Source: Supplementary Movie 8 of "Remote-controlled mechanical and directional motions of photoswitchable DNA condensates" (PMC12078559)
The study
No cells are involved. The authors build micrometre-sized condensates from Y-shaped DNA motifs that bind each other through short sticky ends carrying azobenzene. UV light weakens sticky-end binding and visible light restores it. They test what light switching does to such condensates.

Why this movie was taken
It belongs to the experiments in which UV and visible light are alternated only within a small region, about half the condensate's size, set with a digital mirror device. The region was repositioned by hand during the experiment. The motif is Y2x4 (6-nt sticky ends), without cargo, switched at intermediate frequency; UV 360–370 nm, visible 460–495 nm, about 36 °C (given for the matching figure, not for the movie itself). Greyscale view, apparently phase contrast (60× objective); no fluorescent marker is shown. The irradiated region is not marked in the two frames seen. The field of view may be shifted during filming, so unirradiated objects serve as references. Single panel; printed clock 0 to 358 s; scale bar 50 µm.

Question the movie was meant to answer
How do the shape, edge and position of the condensate, and the material around it, behave over time under repeated localized switching?

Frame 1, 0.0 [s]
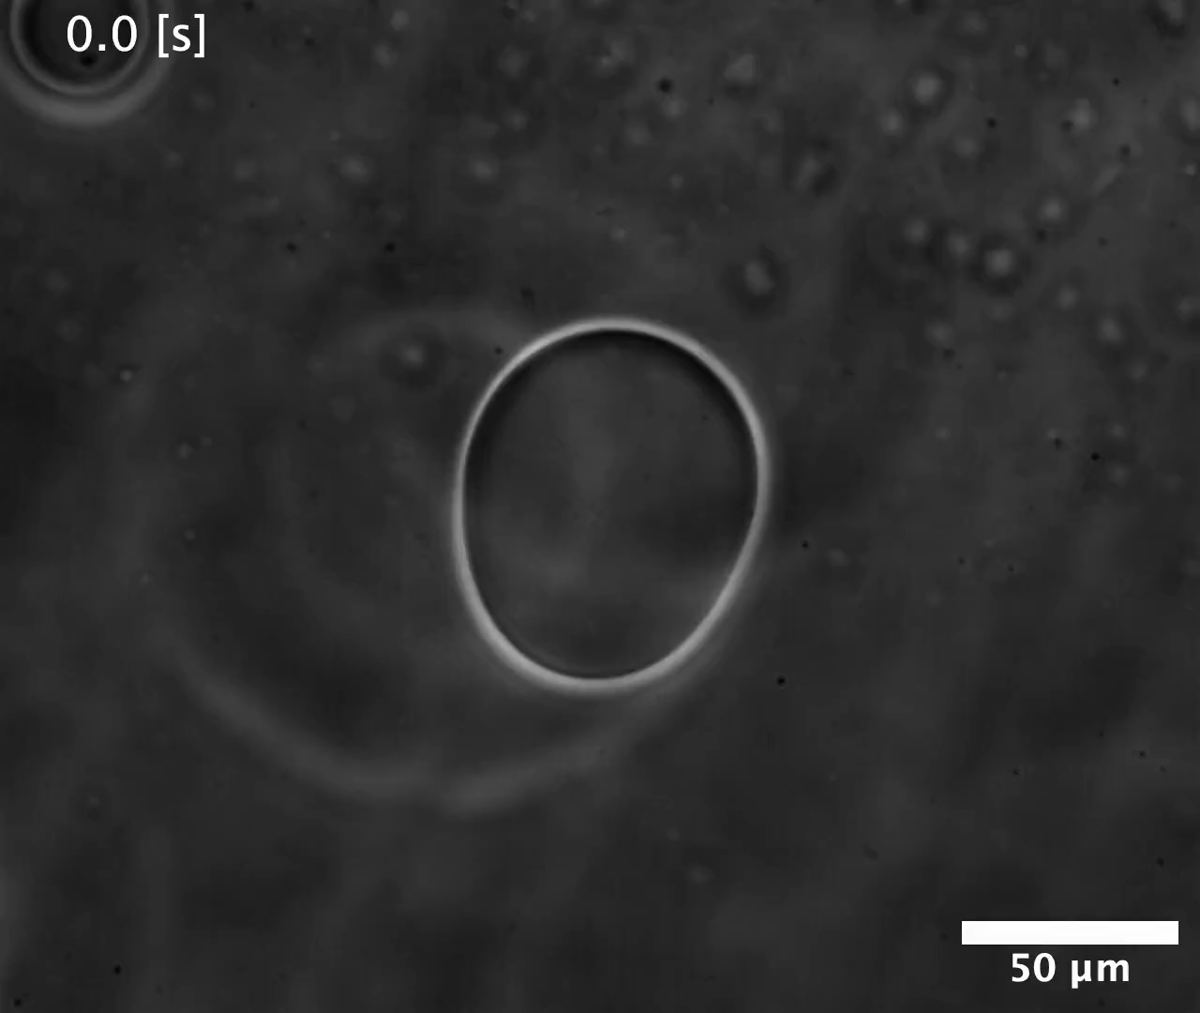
The system is a cell-free droplet built from Y-shaped DNA motifs, each joining up to three neighbours through 6-nt sticky ends into a dynamic, DNA-rich network that separates from the dilute solution. Azobenzene in those ends acts as the switch: in other work, its trans form stacks within the duplex and stabilizes pairing, while UV drives it to the bulkier cis form, loosening the bonds, and visible light reverses this. Alternating the two lights over only about half the droplet tests whether local loss and recovery of cohesion can reshape, erode or move the whole body.

At clock zero the condensate is one cohesive body, about 70 by 85 µm, with a sharp, unbroken phase-contrast edge and no buds, fragments or large internal voids, so the network is holding together. Its egg shape, slightly narrower at one end, departs from the circle that surface tension would favour in a free liquid drop; adhesion, slow relaxation or earlier illumination could explain this. A faint, broad arc lies outside it on one side, possibly DNA-rich material or an out-of-focus object, but one frame cannot tell. A second rounded body at the field corner and small, blurred particles nearby, probably smaller condensates or debris, may serve as position references.

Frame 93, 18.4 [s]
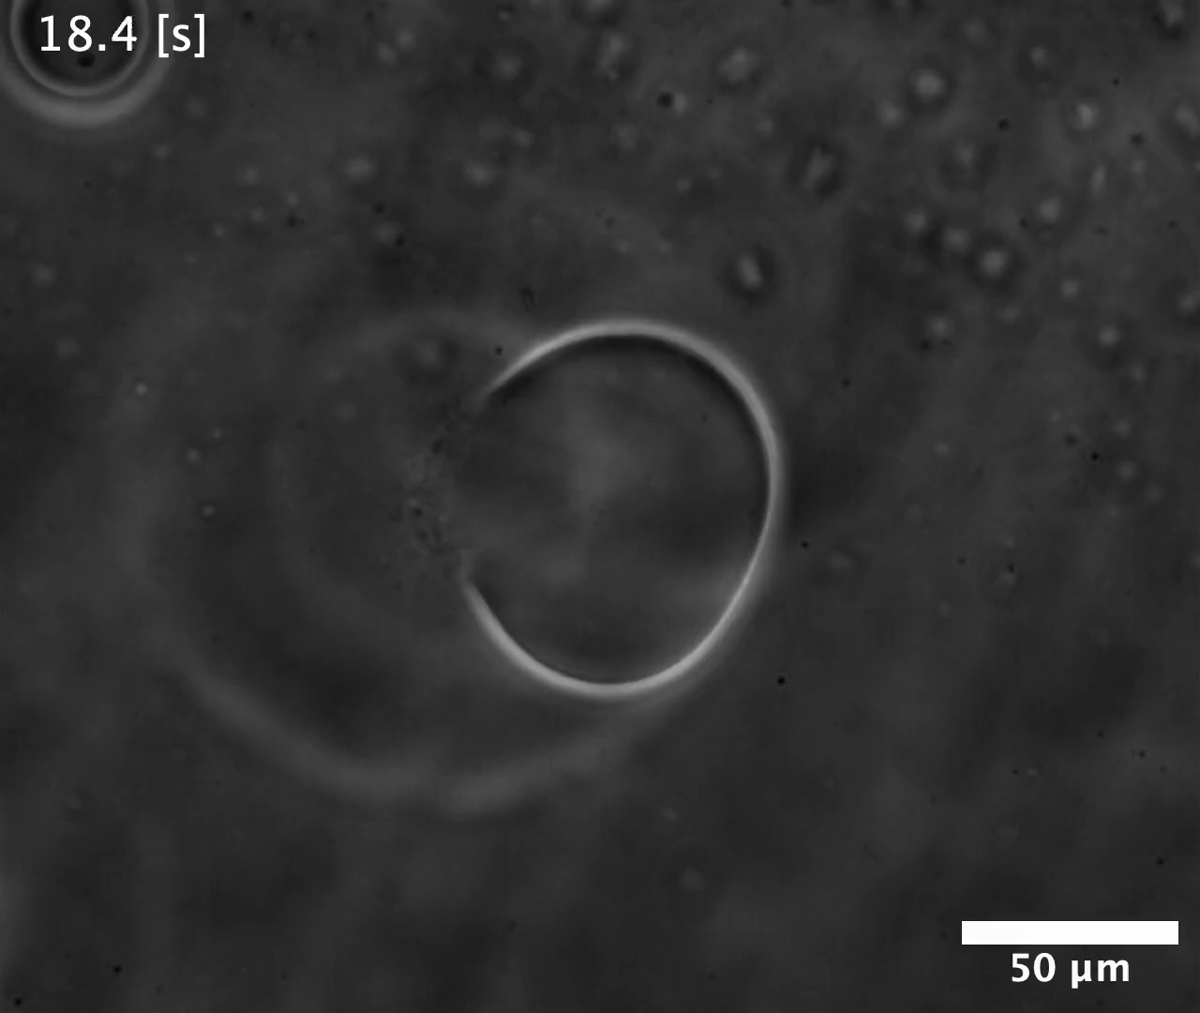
Within 2.8 s, the condensate loses its sharp boundary on the flank facing the faint outer arc, while the rest of its rim stays intact. UV is probably acting there: as sticky ends let go, the network swells or dissolves and its density blends into the solution. By 6 to 12 s the rim largely closes again, slightly uneven, and fine grains appear just outside it. The closure starts with two brief brightenings, at about 5.4–7 and 9–10.5 s, each strongest in a spot roughly 50 µm wide over this flank. They are probably the visible light itself, and the grains are probably released motifs that condensed again under it before they could rejoin the parent body.

The flank reopens from about 15.6 s, just after a much fainter, even brightening at 15.0 s that probably marks UV, and at 18.4 s the gap spans roughly 40 µm, with faint grains still beside it. One open-close-open sequence timed with these light changes supports reversible local cohesion. The opposite rim has moved about 3 µm outward relative to stationary particles, mostly during the first opening, so material may be pushed away from the softened side, but whole-body motion isn't yet separable from reshaping. The outer arc has not changed, so it was not shed here.

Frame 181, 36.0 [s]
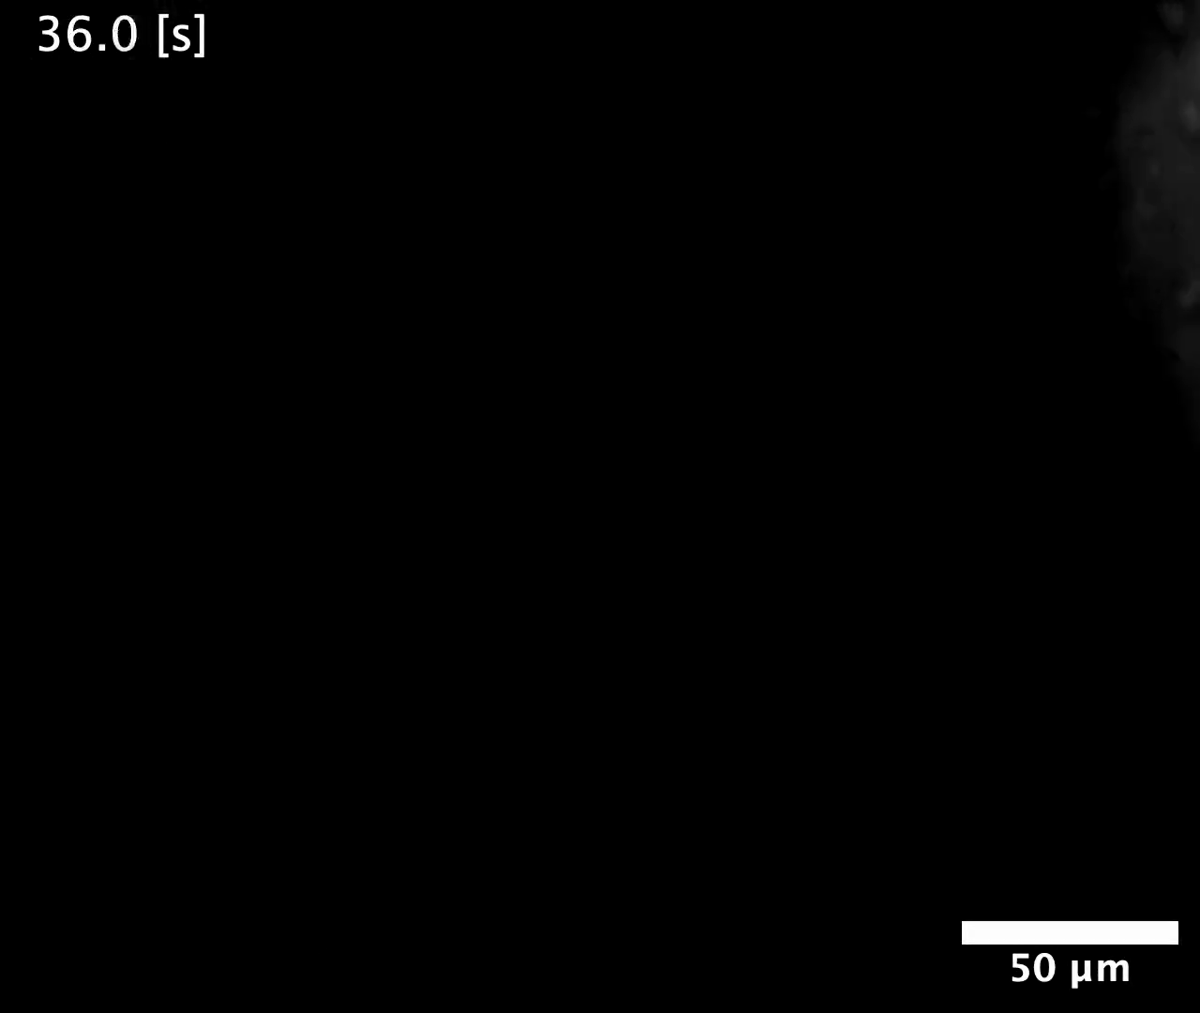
The condensate goes through another round of local loosening and tightening, and this time it leaves lasting debris and makes its first forward moves. The softened flank narrows from roughly 40 µm to about 30 µm wide by 26.8 s, then reopens by 32.8 s. Grains thicken there into a ragged band, densest as the gap narrows, consistent with released motifs condensing again under visible light. Some grains persist through the reopening, so they have not fully redissolved.

From 21 s, when a bright flash centred on the flank probably marks visible light, the far rim's main contour retreats about 6–7 µm toward the softened side by 27 s, with the broken ends shifting the same way. It then holds still while the flank reopens. A second flash at 32.4 s starts another 3–4 µm of advance before the blackout. This reverses the earlier outward displacement, so that was not steady pushing away from the light. Recondensing network may pull the body in, but an outer contour of the far rim stays further back, so part may lag, perhaps adhered to glass, or focus changed. Streaks running inward from the gap suggest uneven density or flow.

The blackout at 36.0 s is blocked viewing light, not dissolution.

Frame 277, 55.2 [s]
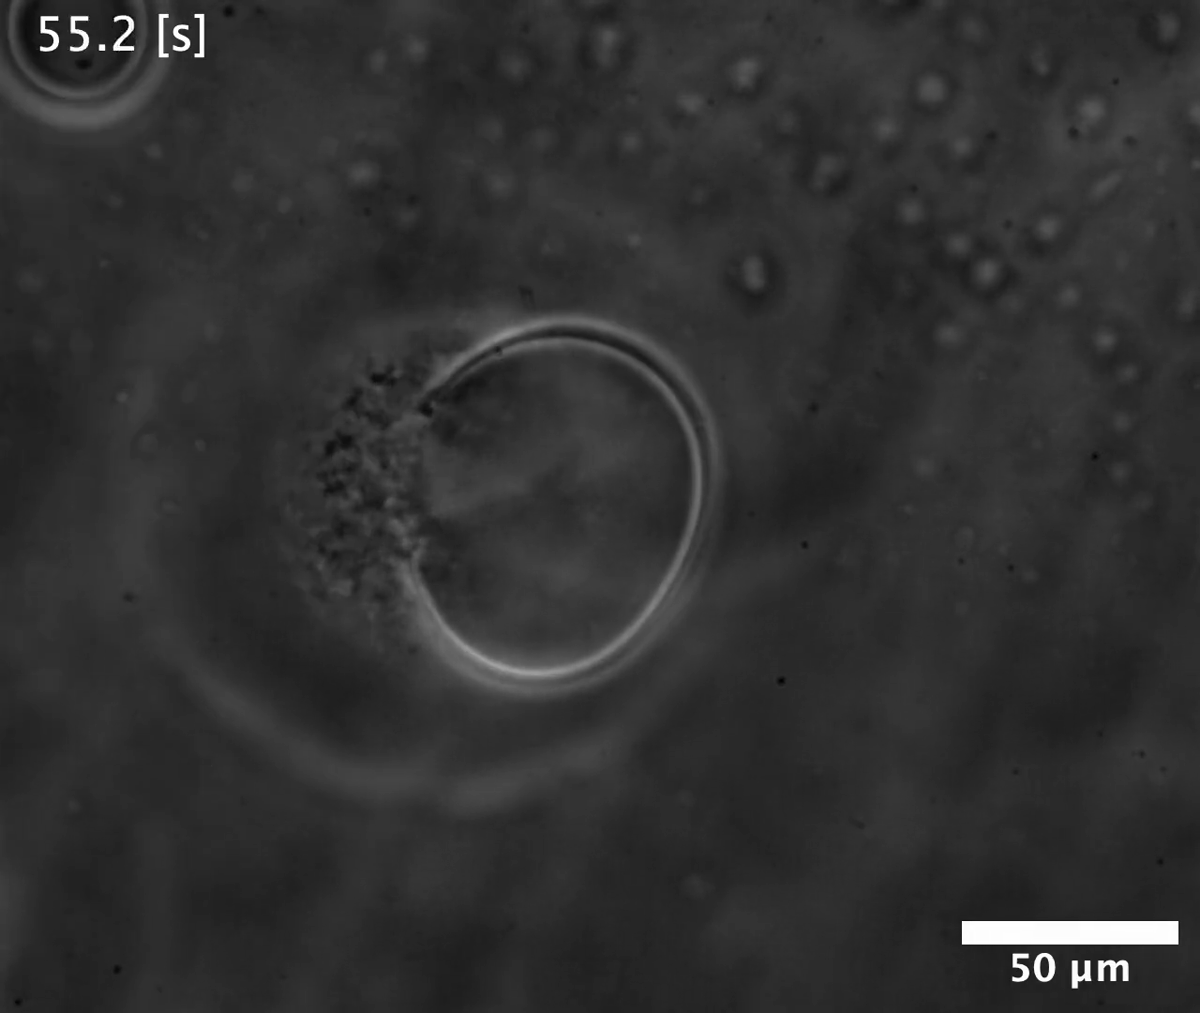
The condensate is now moving as a whole toward its switched flank, settling the question left open earlier. Against stationary particles, the far rim and both broken ends shift about 7–8 µm the same way, while the body's length hardly changes. Most of this comes in a step of about 5 µm between 45.6 and 48.4 s, as the gap narrows from roughly 35 to 32 µm and grains darken. During the preceding opening the body barely moved, or edged backward by about 1 µm. This ratchet-like pattern fits advance during recondensation, probably because re-formed sticky-end bonds draw the intact network toward reattaching material; flow in the solution is an alternative.

Streaks fan from the grains to a dark point deep inside the body at 38.8, 48.4 and 52.0 s, and fade when the flank loosens, most clearly by 55.2 s. They may mark uneven density or strain in the tightening network. The grain band persists through reopening and grows coarser, so released DNA only partly rejoins or redissolves each cycle.

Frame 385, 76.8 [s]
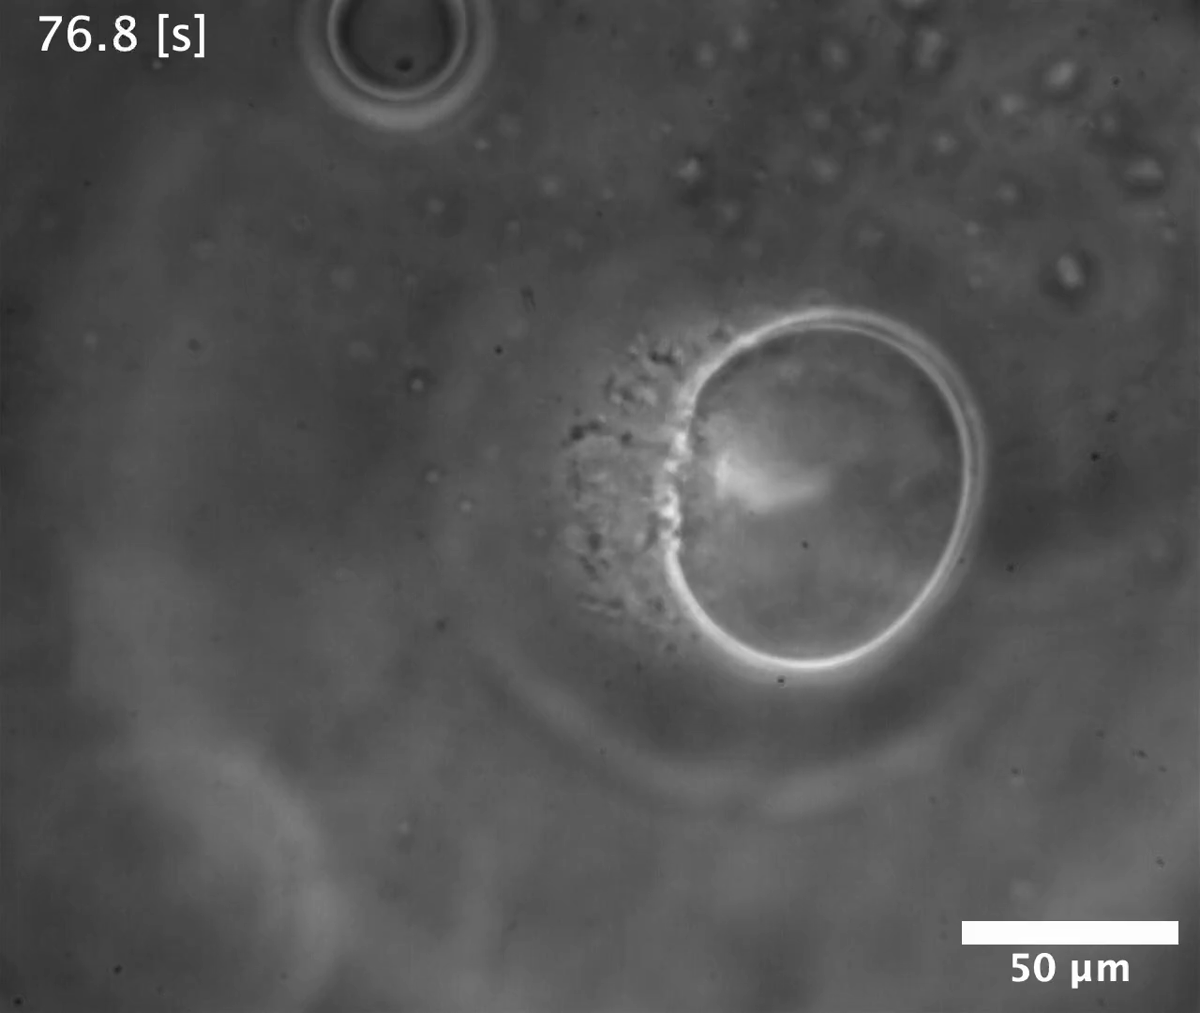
The condensate advances again while its loosened flank seals, which strengthens the link between motion and recondensation. Measured against blurred background particles, the far rim shifts about 11 µm toward the switched flank. About 5 µm of this comes between 58.8 and 62.4 s as the opening narrows, and the advance then slows. The smear at 69.6 s and the roughly 70 µm jump afterward are the field being repositioned, not propulsion.

By 76.8 s a rough, beaded, nearly continuous wall closes the flank. No reopening is seen after 58.8 s, so switching was probably paused or its region moved off, letting sticky ends re-pair undisturbed. The body keeps its size, about 70 by 82 µm. Grains outside become sparser but travel roughly with it, so some DNA probably rejoined or dissolved.

The inward streaks and dark point at 62.4 s give way to a diffuse bright plume inside the flank, perhaps trapped dilute solution or uneven network density. The outer arc stays with the background particles, so the condensate is moving independently of it.

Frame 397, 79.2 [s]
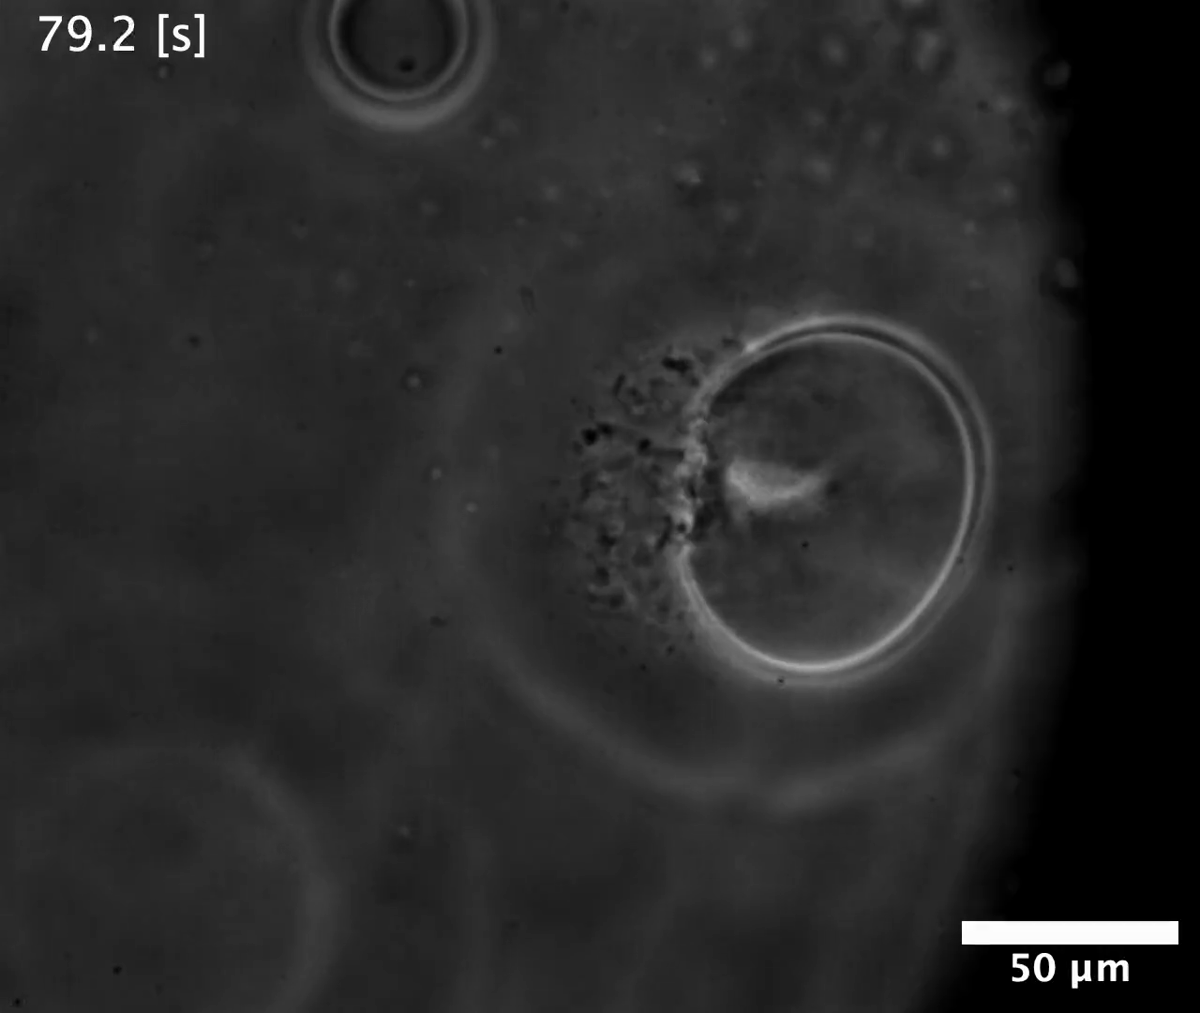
The condensate draws its freshly sealed flank back into itself, reversing its earlier direction of travel. The retreat begins at about 78 s, during a bright flash centred on this flank that is probably visible light. Against stationary particles, the beaded wall moves back about 3–4 µm, while the far rim shifts only about 1 µm the same way. The body therefore shortens slightly along this axis instead of moving as a whole. The neighbouring grains follow by about 3 µm, suggesting that they are loosely tethered to the wall by DNA or carried by local flow.

No gap reopens, so sticky-end pairing still holds the flank closed. The retreat probably reflects contraction as light drives the disordered wall to re-pair and tighten, although a focus change could contribute a little. The bright plume becomes more compact and stays when the flash ends, and dark specks stand out just inside the wall, consistent with uneven network density, but changed illumination also sharpens their contrast.

The darkness spreading beyond the far rim is viewing light being blocked, not dissolution.

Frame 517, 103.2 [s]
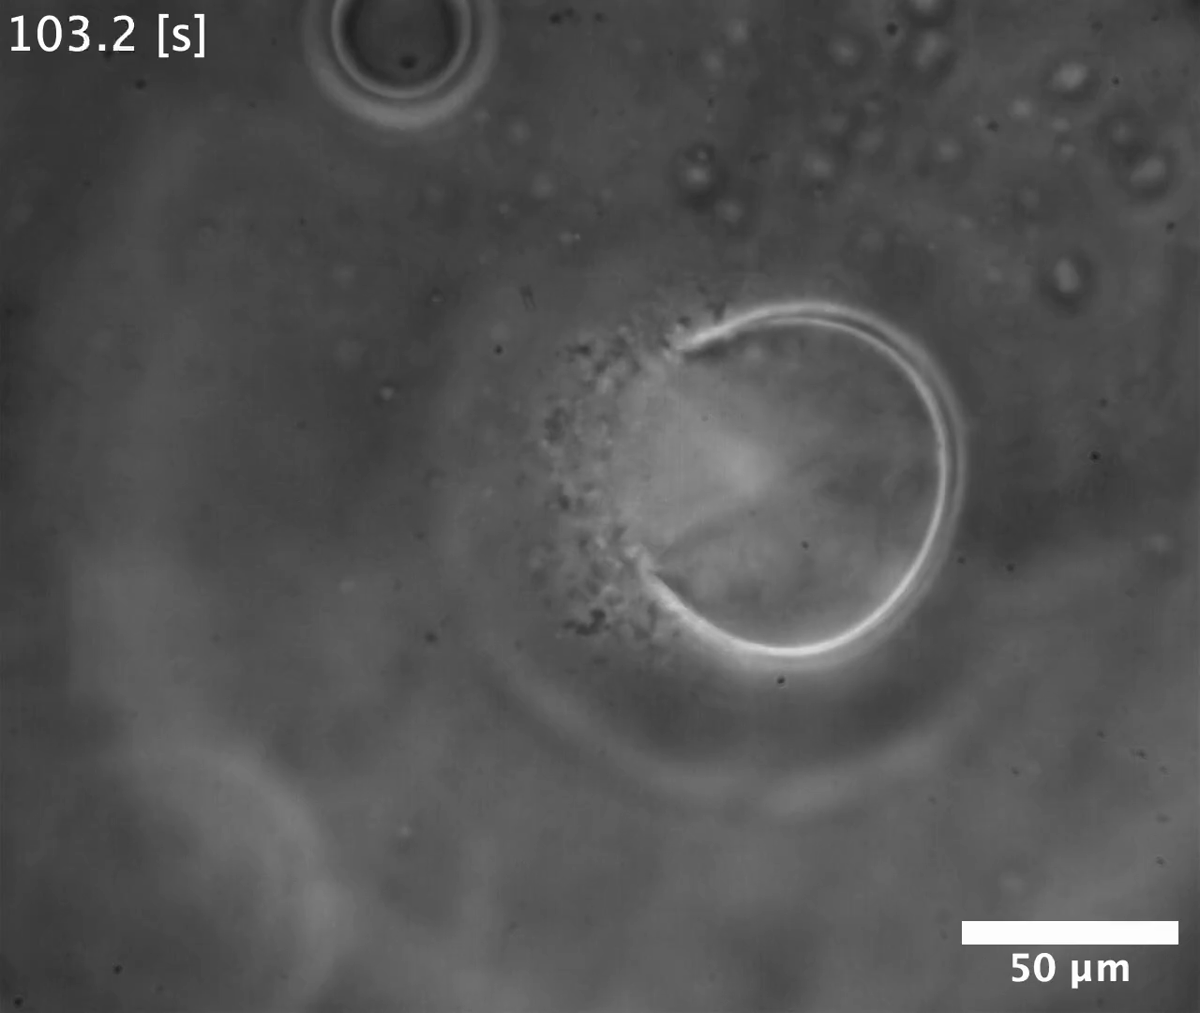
The condensate resumes its open–close cycle, and its motion follows the state of the flank. The wall holds until about 82.2 s; by 83.2 s it is coming apart and the whole body has snapped about 4 µm backward relative to stationary particles. Nearly all of this happens within 0.6 s, as a faint, even brightening probably marks UV, so breaking the wall may release stored tension. A bright, mouth-centred flash at 88.8 s, probably visible light, then starts re-pairing: as the gap narrows from roughly 45 µm at 86.8 s to 30 µm at 95.2 s, the body advances about 9 µm. Over the next reopening, to about 50 µm, it gains only 1–2 µm. The net gain of about 6 µm supports forward steps during re-pairing that outweigh backward slip during loosening. The wall's retreat before 82 s came while it was still sealed, so it fits contraction better than an early stage of this loosening.

Many grains fade by 86.8 s and return as the gap narrows, so much of the released DNA probably redissolves and recondenses each cycle. By 103.2 s they line the outer front, while a wedge of softened or uneven network reaches deep inside. The brightening at 103.2 s is probably visible light coming on again. The intact rim stays sharp, so weakening remains local.

